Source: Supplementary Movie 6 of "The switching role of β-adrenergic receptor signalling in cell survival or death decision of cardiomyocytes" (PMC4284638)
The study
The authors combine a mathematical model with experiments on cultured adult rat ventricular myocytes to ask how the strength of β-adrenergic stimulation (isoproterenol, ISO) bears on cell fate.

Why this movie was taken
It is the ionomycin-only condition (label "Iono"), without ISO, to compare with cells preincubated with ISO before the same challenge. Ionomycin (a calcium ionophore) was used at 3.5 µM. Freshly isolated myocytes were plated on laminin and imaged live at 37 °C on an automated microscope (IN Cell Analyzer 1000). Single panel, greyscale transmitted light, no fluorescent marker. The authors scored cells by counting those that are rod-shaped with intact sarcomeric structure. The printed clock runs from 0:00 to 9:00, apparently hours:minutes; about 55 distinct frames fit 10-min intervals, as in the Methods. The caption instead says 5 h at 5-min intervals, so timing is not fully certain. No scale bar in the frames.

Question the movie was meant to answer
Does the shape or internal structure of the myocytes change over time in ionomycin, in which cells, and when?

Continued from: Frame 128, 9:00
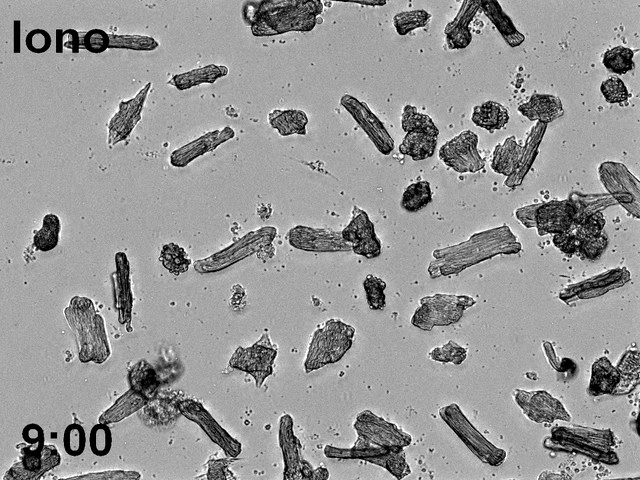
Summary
Adult myocytes stay rod-shaped while calcium clearance keeps up with entry and ATP lets crossbridges detach. In ionomycin, clearance or energy supply probably failed in some cells, which contracted without relaxing. Most rods looked intact through the first 1.5 h, apart from some cells already collapsed at 0:00. Abrupt hypercontracture then took one rod between 1:50 and 2:00, a touching group plus separate cells between 2:20 and 2:30, and the bent myocyte, knobbed since 2:20, between 3:40 and 3:50.

After 3:50 abrupt losses were fewer, but injury continued slowly. The broad, tapered myocyte below the stepped rod lost about a quarter of its tip-to-tip length by 9:00, still striated; the broad cell near the opposite edge lost about 16% and a narrow dark rod about 19%. One of the paired rods beside the fan-shaped cell compacted around 4:40. The upper of the joined rods was short by 5:00 and a dark body by 7:10, and an upright rod crossing its neighbour bunched up by 7:30. The gently curved rod, the broad stepped rod and several slender rods barely changed.

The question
Yes: shape changes in a subset of myocytes, at different times and speeds. Comparing 0:00 with 2:40 shows the abrupt collapses; 2:40 with 5:30 shows the bent, knobbed cell become a compact body; 5:30 with 7:30 shows the short, broad cell grow spiked corners and lose its striations; 9:00 shows slow shortening alongside preserved rods. Internal structure is lost in the dark, blebbed cells, while many slowly shortened cells keep visible striations, though fine sarcomere order is not resolved.

The movie answers partly. Timing is clear on the printed clock, but the caption disagrees with it, and intermediate shapes make rod counts threshold-dependent. In the paper's control movie several rods also round up or contract at their ends by 9:00 on its clock, so collapse itself is not specific to ionomycin. Ten hand-picked control rods lost at most about 13% of their length, less than the slow shorteners here, but one field each cannot settle the cause.

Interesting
Myocytes shorten in two modes, abrupt collapse or slow loss of length over hours, and a few slow cells also take sudden steps. The modes are clear; a link to cell shape is weak, because broad cells and a narrow rod both shortened slowly while the broad stepped rod lost only about 5%. Slow shortening could reflect sustained moderate calcium or gradual ATP loss. Tracking length with calcium and ATP sensors, against width, would test this.

Contracture can stop within one cell. A knob-ended rod at the upper edge persists from 2:30 to 9:00, while the bent, knobbed cell collapsed after about 80 min. Arrest is well supported, its cause is not; local calcium control or laminin anchorage are possible. Imaging calcium and varying adhesion, or adding blebbistatin, could separate them.

A touching group collapsed together between 2:20 and 2:30. Hypercontracture can pass between paired cardiomyocytes through gap junctions in other work (PMC12325465), and pulling is possible, but separate cells failed then too, so confidence is low. Gap-junction blockers and sparse plating, with statistics on neighbour timing, would test it.

